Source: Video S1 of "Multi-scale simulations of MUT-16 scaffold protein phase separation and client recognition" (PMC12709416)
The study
The authors combine computer simulations at several resolutions with test-tube experiments to study MUT-16, the scaffold protein of Mutator foci (RNA-silencing compartments in C. elegans germ cells), and how it recruits its partner MUT-8. They compare disordered pieces of MUT-16, including the foci-forming region (FFR, about residues 773-944).

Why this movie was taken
It accompanies the in vitro assays of the purified pieces. There are no cells: the FFR was made in E. coli as an MBP fusion. In the described assay, 3C protease cuts off the MBP tag, and after 60 min at room temperature the mix is placed in a framed slide under a coverslip. Imaging there is label-free, transmitted-light (stated as bright-field), on an inverted widefield microscope with a 100x oil lens; grey levels are optical contrast, not a marker. Single panel. The printed clock runs from 0 to 51 s over 52 frames, so about 1 s per frame. A scale bar is drawn, but its length, and the protein concentration, are not stated for this movie.

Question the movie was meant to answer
How do the bodies in the FFR sample behave over time, and what does this suggest about their material state?

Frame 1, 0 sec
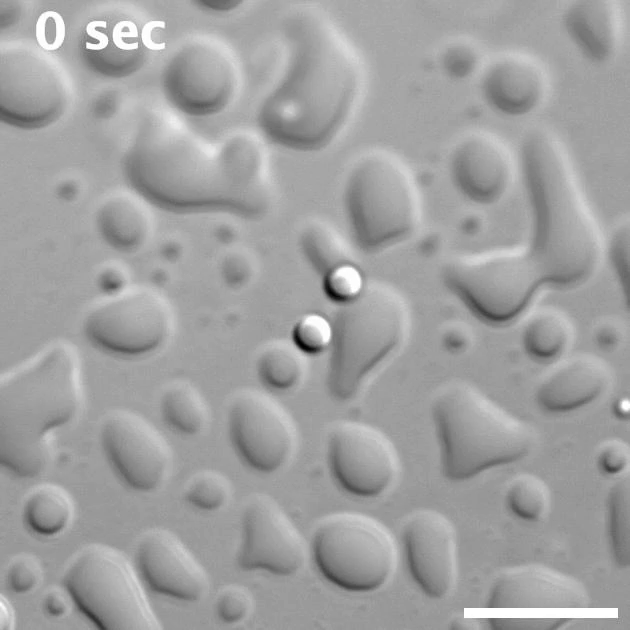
The bodies here are protein-rich condensates of the MUT-16 FFR, a disordered segment that in worm germ cells is needed for Mutator foci to form. MBP normally keeps such a fusion soluble. Once 3C protease removes it, many weak, multivalent contacts between FFR chains can pull them into a dense phase surrounded by dilute solution. No cell, RNA or ATP-driven machinery is expected here, so any reshaping should come from interfacial tension, viscosity and contact with the glass. The test is whether touching bodies merge and relax, as liquids do, or stay stuck as gels or aggregates.

Separation is already well advanced: dense bodies of many sizes, all smooth-edged and visible by refractive contrast, crowd the field. The small ones are mostly round, as surface tension favours, while many larger ones are oval, triangular or bent, including an L-shaped body whose two arms join at a corner. Flat, low-relief bodies like these are probably wetting the coverslip with pinned edges, or are recent mergers not yet rounded; slow, gel-like relaxation would look similar. Two strongly refracting spheres sit against a flatter body near the centre. They are probably droplets that have not spread on the glass, though a bead or bubble is possible. One frame cannot settle the material state.

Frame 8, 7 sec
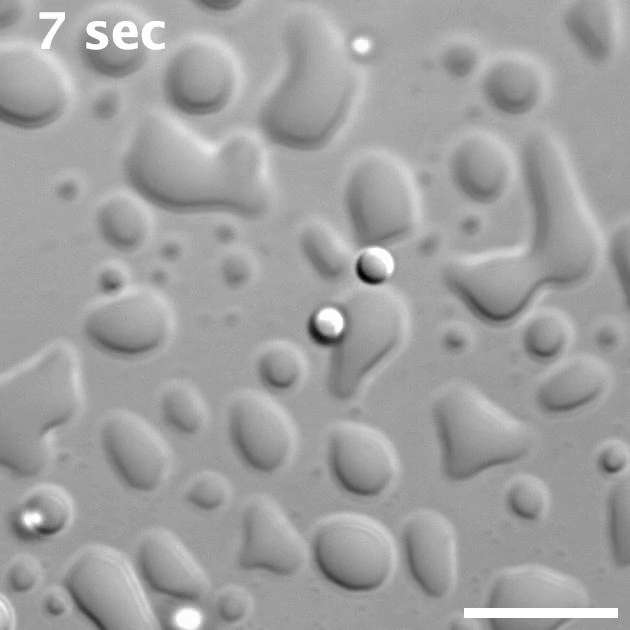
The FFR sample holds two populations: condensates settled on the glass, and spheres still suspended in the dilute phase. The two strongly refracting spheres, which I described as sitting against a flatter body, are in fact mobile. Both creep the same way, and the upper one leaves the short rod-like condensate, whose end is now exposed and smoothly rounded. Blurrier bright spheres pass over the large bent body near the top in the same general direction and faster. Shared direction suggests slow flow under the coverslip, with fluid farther from the glass probably moving faster, rather than diffusion alone.

Most settled bodies hold position and outline, including the L-shaped one; pinning to the glass or high viscosity could each explain that. The knobbed condensate next to the large bent body may be an exception, because its knob, which stood out at 0 s, begins to blend into the main lobe, as an unfinished liquid merger would. No new merger has occurred. The lower sphere now overlaps the flat body's edge, and another has drifted onto a round droplet near the left side, but overlap in projection need not mean contact. Whether these spheres fuse is the next test.

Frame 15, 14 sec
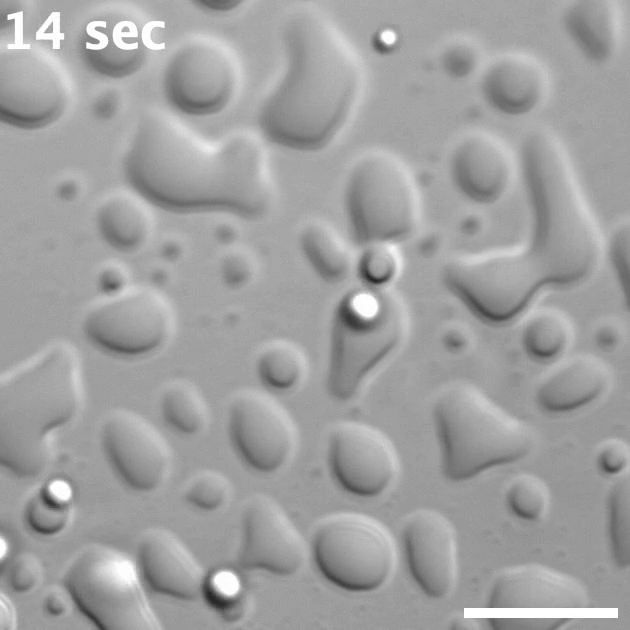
The upper of the two central spheres has probably landed on the glass and is already starting to join the oval condensate beside it. Within about two seconds it loses most of its strong refraction, becomes a ring and stops drifting, wedged between the oval, rod-shaped and flat condensates. Its rim then keeps fading, as the steep sides of a liquid FFR droplet would during wetting. From about 11 s the rim facing the oval fades together with the stretch of the oval's edge opposite it, while the rest of that edge stays sharp. By 14 s the ring is a U open toward the oval, and no suspended sphere covers the junction, so a liquid neck has probably opened within about five seconds of arrest. A rigid bead or bubble is now unlikely.

The lower sphere keeps its refraction and glides over the flat body, whose outline does not deform, so it is probably still suspended above it. The sphere near the left side likewise passes across the round droplet and leaves both intact. The sphere near the top wavers back and forth, suggesting Brownian motion added to slow flow. The knob next to the large bent body continues to blend into its main lobe; most other settled bodies hold their outlines.

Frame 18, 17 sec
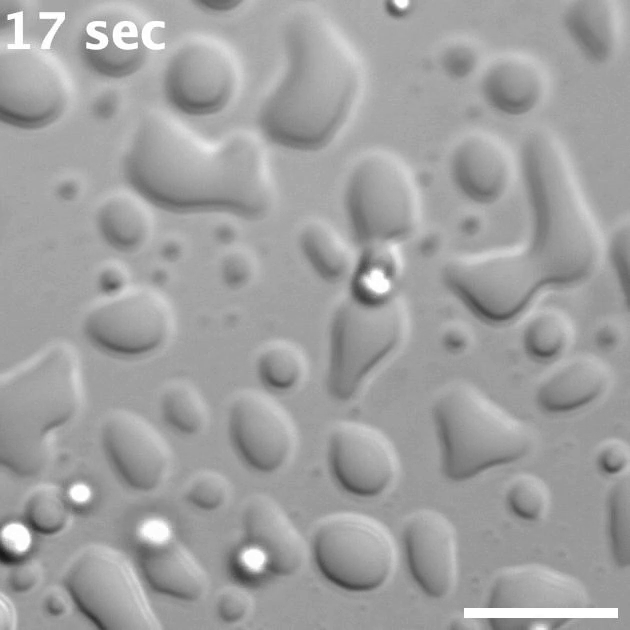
The lower central sphere has left the flat condensate and caught up with the landed droplet, while that droplet continues to open into the oval condensate. At 16 s, before the sphere covers it, the droplet's remaining rim is a U whose sides run toward the oval, and the oval's edge across the junction keeps fading, as a widening liquid neck would. The sphere slows as it arrives, and at 17 s its single bright spot becomes irregular where it overlaps the lobe's tip. Early coalescence of sphere and lobe would look like this, but so would a suspended sphere acting as a lens; a lasting single outline would decide it. The flat body's upper edge is intact, so the sphere passed over it without merging.

Elsewhere the suspended spheres keep drifting the same way. One uncovers a small round condensate and moves over the triangular one, and another wavers before leaving its round droplet, again leaving both intact. A blurred sphere crosses between two elongated condensates and sharpens, so it is probably nearing the focal plane. Apart from the slowly blending knob next to the large bent body, the settled bodies show no obvious relaxation.

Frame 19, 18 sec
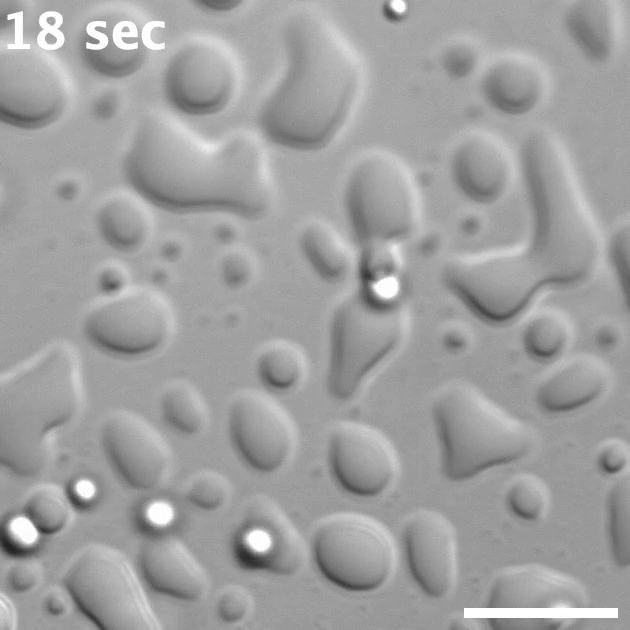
The lower central FFR sphere has not fused with the landed droplet: it has backed off toward the flat condensate, and its bright spot is compact again. The irregular spot at 17 s was therefore more likely optical overlap, because coalescing liquid droplets would not be expected to separate. The landed droplet itself does not return as a ring. Its sides run straight up into the oval condensate and only a darkened tip shows beside the sphere, so it is probably becoming a lobe of the oval. Sphere and lobe still overlap in projection; slow film drainage or a height difference could be delaying a merger, and this miss does not argue for a gel.

The other suspended spheres keep drifting together. One pulls clear of an elongated condensate and sharpens, leaving that body's rounded end intact, so it was passing above rather than attached. Another now abuts a small round condensate near the lower left, its bright spot stretched along the shared edge, but contact cannot be told from lensing yet. The other settled FFR bodies show no visible change over this second.

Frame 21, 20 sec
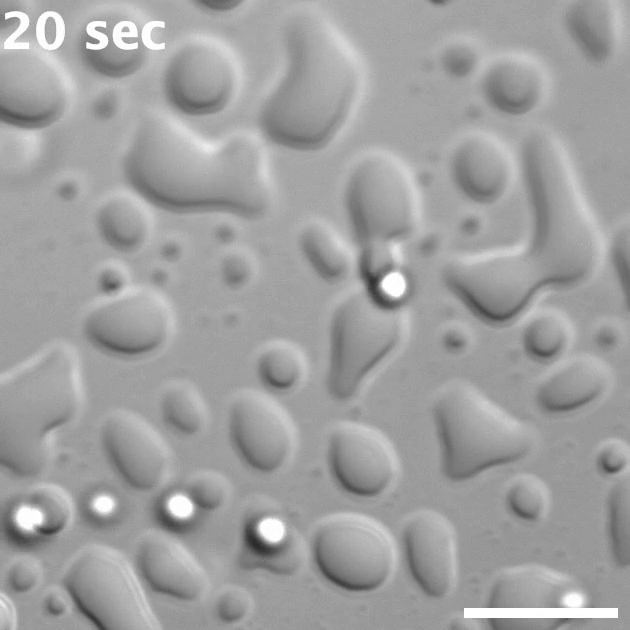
The landed FFR droplet continues to merge with the oval condensate. At 18-20 s its sides run into the oval's margin and the oval's former edge across the junction keeps fading, so the low-relief material below the oval is a lobe connected by an opening neck. The sphere still covers the lobe's tip, so the state of that end is unclear. The sphere shifts only slightly and stays compact and strongly refracting, so it has not visibly coalesced. Its slow motion compared with other spheres suggests drag near the glass or weak contact.

Near the lower left, a sphere now overlaps the small round condensate. Its bright spot is notched and the condensate's far rim persists, so two bodies probably remain, one above the other. Another sphere reaches the edge of a different small condensate without altering its outline. A smaller sphere moves partly against its neighbours' direction, consistent with Brownian motion on top of the flow. Among the other settled bodies, the knob next to the large bent body keeps blending slowly into its main lobe, while most do not visibly relax.

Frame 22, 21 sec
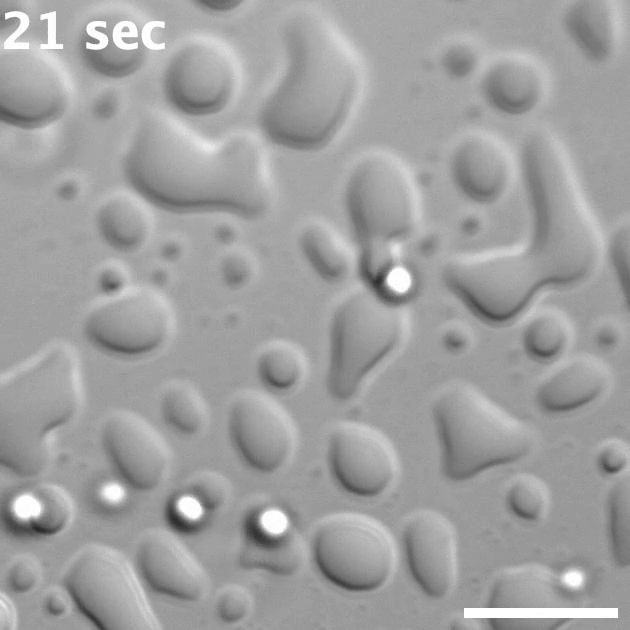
The landed FFR droplet is joining the oval condensate, not the sphere. The lobe below the oval persists and its outer side runs straight into the oval's margin, as an opening liquid neck would. Part of the oval's former lower edge is still faintly visible across the junction, so the merger is under way but incomplete. The refractile sphere edges sideways around the lobe and stays compact, so it is not the fusion partner.

The sphere that overlapped a small round condensate slides along its rim, uncovering more of an intact edge, so those two have not merged. Its neighbour advances farther onto another small condensate, and its bright spot stretches along the shared border, which could be contact or lensing. Another sphere clears the edge of a large condensate without deforming it. The other settled bodies show no visible change over this second.

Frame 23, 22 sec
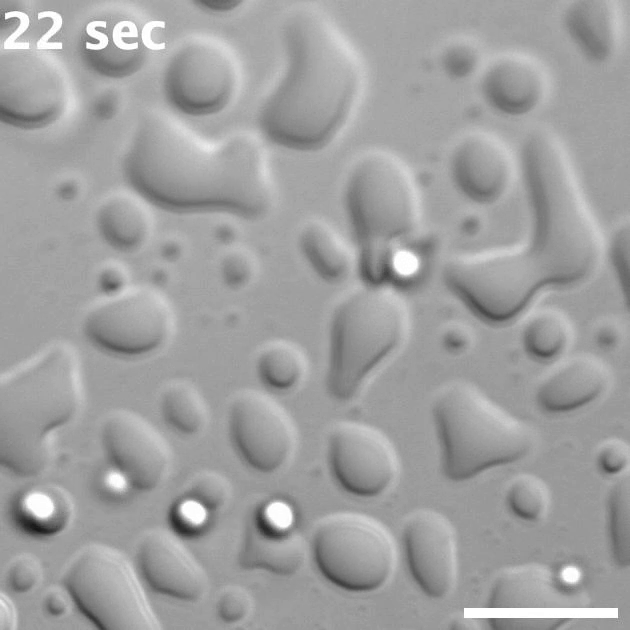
The central sphere still has not fused. It moves on past the landed FFR droplet and stays compact, uncovering an intact upper edge on the flat condensate. The lobe it leaves behind stays joined to the oval condensate, so this material is not just lensing by the sphere. Part of the oval's former lower edge is still faintly visible across the junction, as expected for a liquid neck that is only partly open.

Near the lower left, a sphere has moved almost fully over a small round condensate. Its previously notched bright spot is now smoother, and one dark rim nearly encloses both bodies. Coalescence or simple stacking could produce this, and the condensate's faint far rim favours two bodies for now. The next sphere but one slips around another condensate's edge, partly against the general drift, probably deflected by near contact, or jostled by Brownian motion, without merging. The other large settled bodies look unchanged over this second.

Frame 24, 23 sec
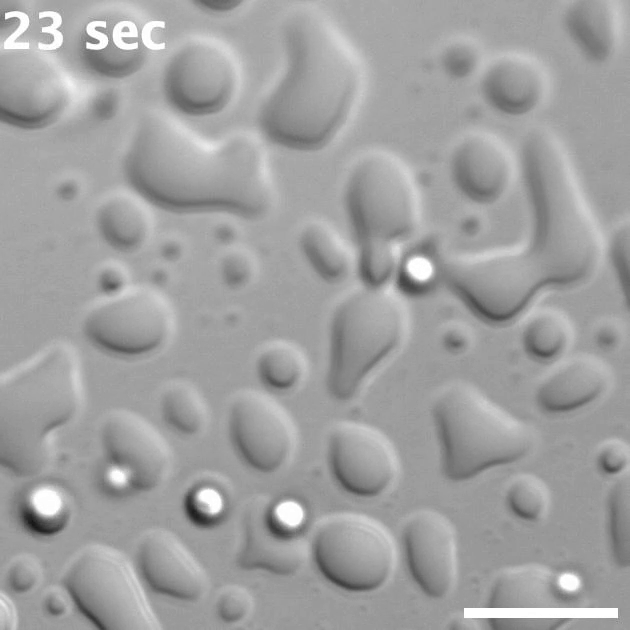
The landed FFR droplet now shows as a narrow lobe hanging from the oval condensate, because the central sphere has moved clear of it, toward the L-shaped body, still compact and unfused. With the sphere's lensing gone, the lobe's outer side runs smoothly into the oval's margin, which strengthens the case for a liquid neck. A faint trace of the oval's lower edge still crosses the junction and the other side stays notched, so coalescence is partial. The lobe's tip also nearly touches the flat condensate, but a dark boundary remains.

Near the lower left, the next sphere along slides over its small round condensate until the two are almost concentric, with the condensate's faint rim still around it. That is stacking so far, as for the sphere beside it, which still sits over its own condensate. A third sphere uncovers more of the irregular condensate beneath it, whose upper corner is intact. Elsewhere, the knob next to the large bent body has become much less distinct since the movie began, so at least one settled body is rounding up slowly.

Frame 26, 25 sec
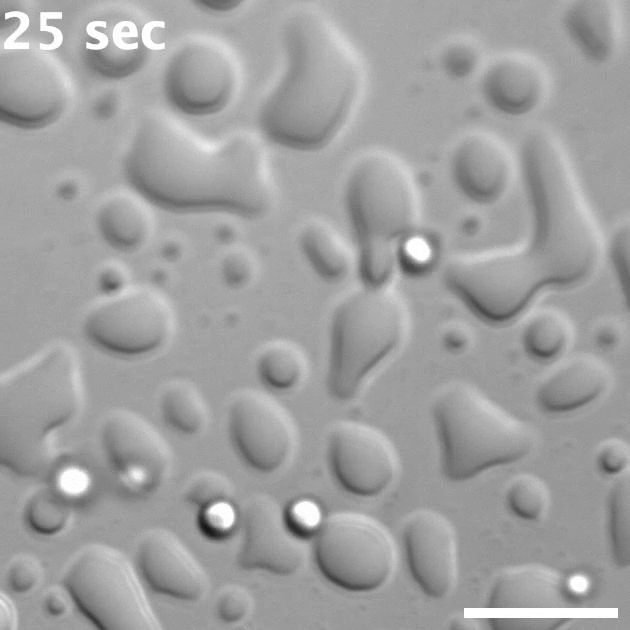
The suspended FFR spheres are still separate from the condensates beneath them. Near the lower left, one sphere pulls clear of its small round condensate, which reappears whole, so the shared dark rim that I left open to coalescence at 22 s was stacking. The next sphere slides partly off its own condensate and exposes a rounded cap, which supports the same reading, although the rest is still hidden. A third leaves the irregular condensate and reaches the edge of the neighbouring oval one, then turns aside without deforming it. Either near contact or Brownian motion could explain that turn.

The central sphere reverses within a second and moves up beside the oval condensate, away from the L-shaped body, so random motion or local drag outweighs the weak flow here. The lobe under the oval barely changes over these two seconds and has not retracted, so its neck is relaxing slowly, through high viscosity or partial pinning to the glass. The other settled bodies show no obvious change in this interval.

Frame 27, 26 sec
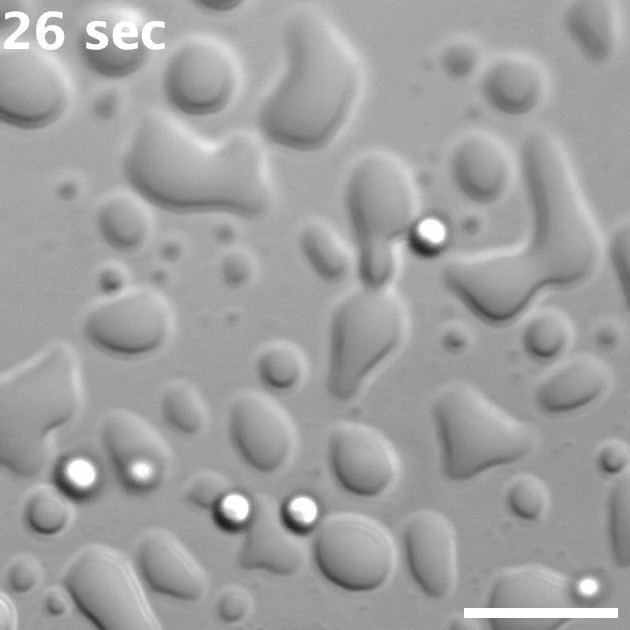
The central FFR sphere moves away from the oval condensate and is still compact, so their near contact at 25 s did not lead to fusion. Its departure uncovers a sharp notch where the lobe meets the oval on that side, while the opposite margin runs on smoothly. The lobe therefore persists without the sphere's lensing, which supports attachment to the oval. Liquid under tension should round off such a notch, so the neck must be relaxing slowly or be partly pinned to the glass.

Near the lower left, two blurred spheres sharpen while the settled bodies keep their focus, so these spheres are probably sinking toward the glass. One leaves a small round condensate whole. The other overlies the end of an oval condensate, and their dark rims now nearly coincide, but earlier pairs like this proved to be stacked. A third sphere uncovers more of its condensate, while its neighbour barely moves, so drag differs locally. The L-shaped body, although still angular, has shifted slightly since the start: the upper margin of its lower arm has crept toward the inner corner, as slow rounding would produce.

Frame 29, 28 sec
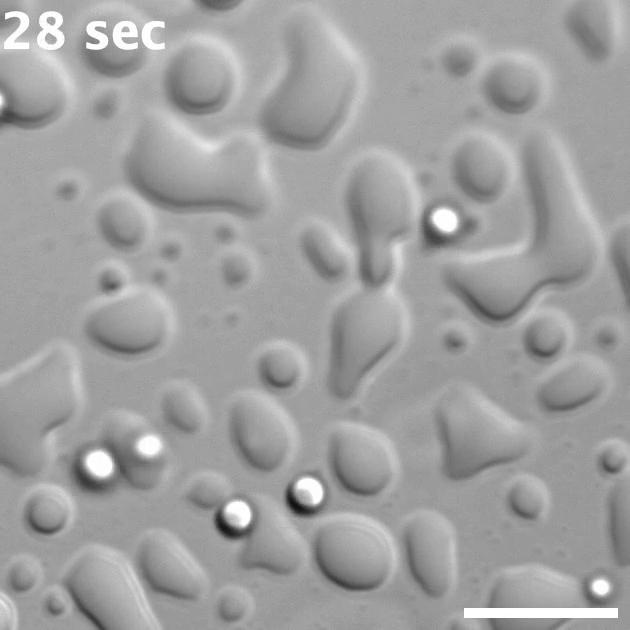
The suspended FFR spheres are again passing over settled condensates without fusing. The sphere whose rim nearly coincided with the end of an oval condensate moves toward that body's middle and uncovers its rounded end intact, so that pair was stacked. A second sphere drifts up to the oval's side, where dark rims overlap, but contact cannot be told from optical overlap.

Next to them, one sphere uncovers its small condensate whole and now sits against the irregular one. Its neighbour moves the opposite way, clearing the irregular and large oval condensates. Such divergent steps between close neighbours within a second fit Brownian motion on top of the weak flow.

The central sphere moves farther from the oval with the lobe and now partly covers a tiny condensate. The lobe's sharp notch persists, but the dark edge at its tip is weaker than at 22-23 s, so the lobe is flattening or beginning to bridge to the flat condensate. Its neck therefore relaxes, only slowly. The passing spheres' failure to fuse says little about viscosity, because most were probably never in contact.

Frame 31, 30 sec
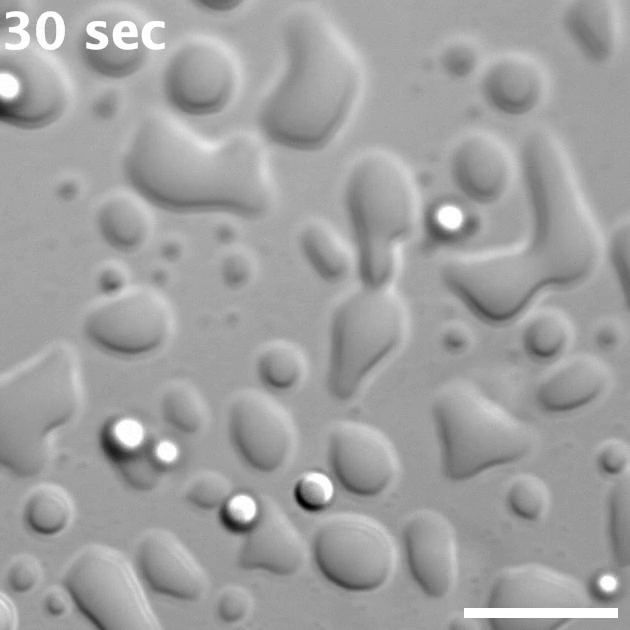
Two suspended FFR spheres near the lower left have come close together over one oval condensate, making them a new fusion candidate. The larger crosses onto the oval's upper end while the smaller stops advancing at its side, so the gap closes mostly in the last second. Two bright spots remain with a dark border between them, so they have not merged, and they may lie at different heights.

Their neighbours creep the same way, as do the central sphere and one crossing a condensate at the upper left, so weak flow again dominates. The sphere nearing another oval has almost stopped, and its centre turns grey inside a crisper rim, leaving only a bright crescent. It is probably reaching the glass, although it has not spread. A faint, diffuse brightening over the triangular condensate is probably an out-of-focus droplet above it.

The dark edge between the lobe's tip and the flat condensate keeps fading, and the trace of the oval's edge across the lobe's neck is weaker than at 23 s. Settled FFR on the glass is therefore relaxing, though much more slowly than the spheres move.

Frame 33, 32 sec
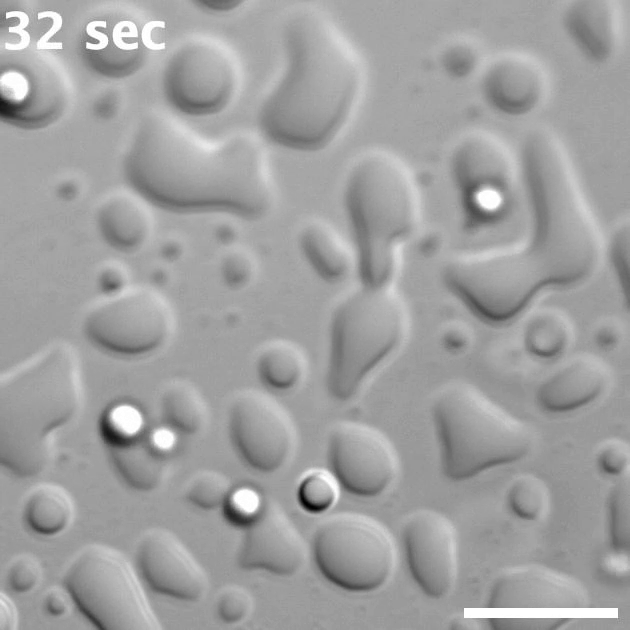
A second suspended FFR sphere has probably landed on the glass, beside an oval condensate near the lower centre. By 32 s its remaining bright crescent has narrowed into a grey-centred ring with a crisp rim, and it barely moves afterward. This is the same change the first landed droplet showed, and it completes the greying seen at 30 s. The settled bodies keep their focus, so this sphere changed height rather than the microscope. It has not yet flattened fully, and the oval's edge beside it is intact, so fusion is now the test.

The paired spheres near the lower left move on together with two bright spots and an unchanged gap, so they have not fused. The central sphere moves up to the edge of a small oval condensate inside the L-shaped body, where contact is unclear. The diffuse brightening drifts toward a round condensate, whose relief turns ring-like; that is probably lensing by an out-of-focus droplet above. The lobe's tip now meets the flat condensate across only a faint dark edge, so those two bodies may be joining.

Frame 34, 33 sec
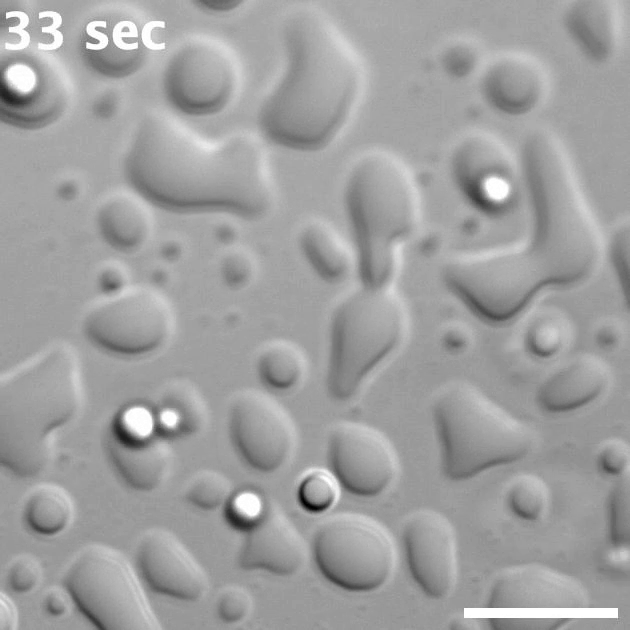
The two suspended FFR spheres near the lower left draw closer and now sit almost rim to rim, making them a stronger fusion candidate. The smaller one swings upward beside the larger and onto a neighbouring condensate, while its dark rim sharpens, so it is probably sinking toward the larger sphere's height. Two bright spots and a thin dark border remain, so they have not merged. The larger one uncovers more of the oval condensate, whose outline is intact.

The sphere that probably landed at 32 s stays in place with its grey centre and crisp rim, so that change was not a one-frame flicker. It has not visibly flattened further or joined the oval, so wetting is at most partial.

The central sphere uncovers the tiny condensate and overlaps the small oval's lower edge, where contact remains unclear. The round condensate's ring gives way to a bright centre, supporting lensing by a droplet above. The lobe and its notch show no further change over this second.

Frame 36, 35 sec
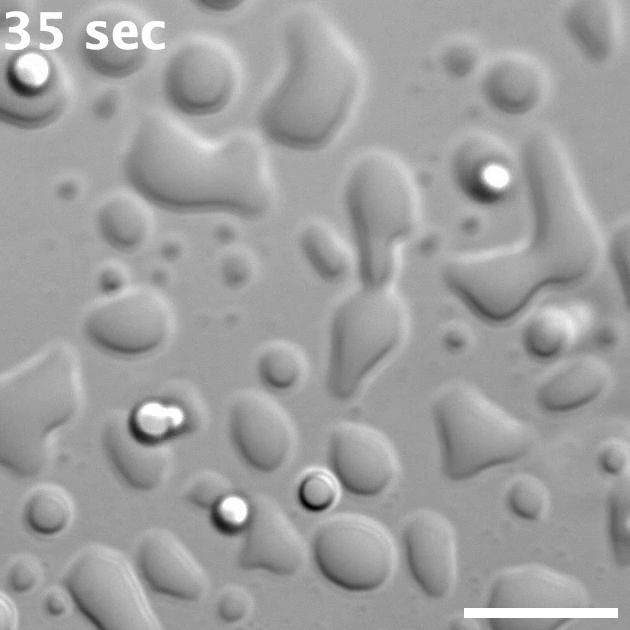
The two suspended FFR spheres near the lower left may now be coalescing. By 34 s the thin dark border between them has given way to one peanut-shaped bright area with a shared dark rim, and at 35 s that outline persists as the pair shifts slightly together. An opening liquid neck would look like this, and it lasts longer than the false signal at 17 s. The waist has not rounded up, though, so spheres stuck together or overlapping at different heights remain possible. The larger one also turns partly grey inside, probably because it is sinking or its optics changed on contact.

The central sphere moves almost fully over its small oval, then shifts back, which suggests stacking. Below the L-shaped body, the diffuse brightening slides off the round condensate and leaves it whole, confirming an out-of-focus droplet passing above. A sphere over the irregular condensate steps against the general drift and uncovers that body's intact tip. The landed sphere keeps its outline while its rim contrast declines slightly, as early wetting would produce. The lobe's notch is softer than when first uncovered at 26 s, so that neck is still relaxing.

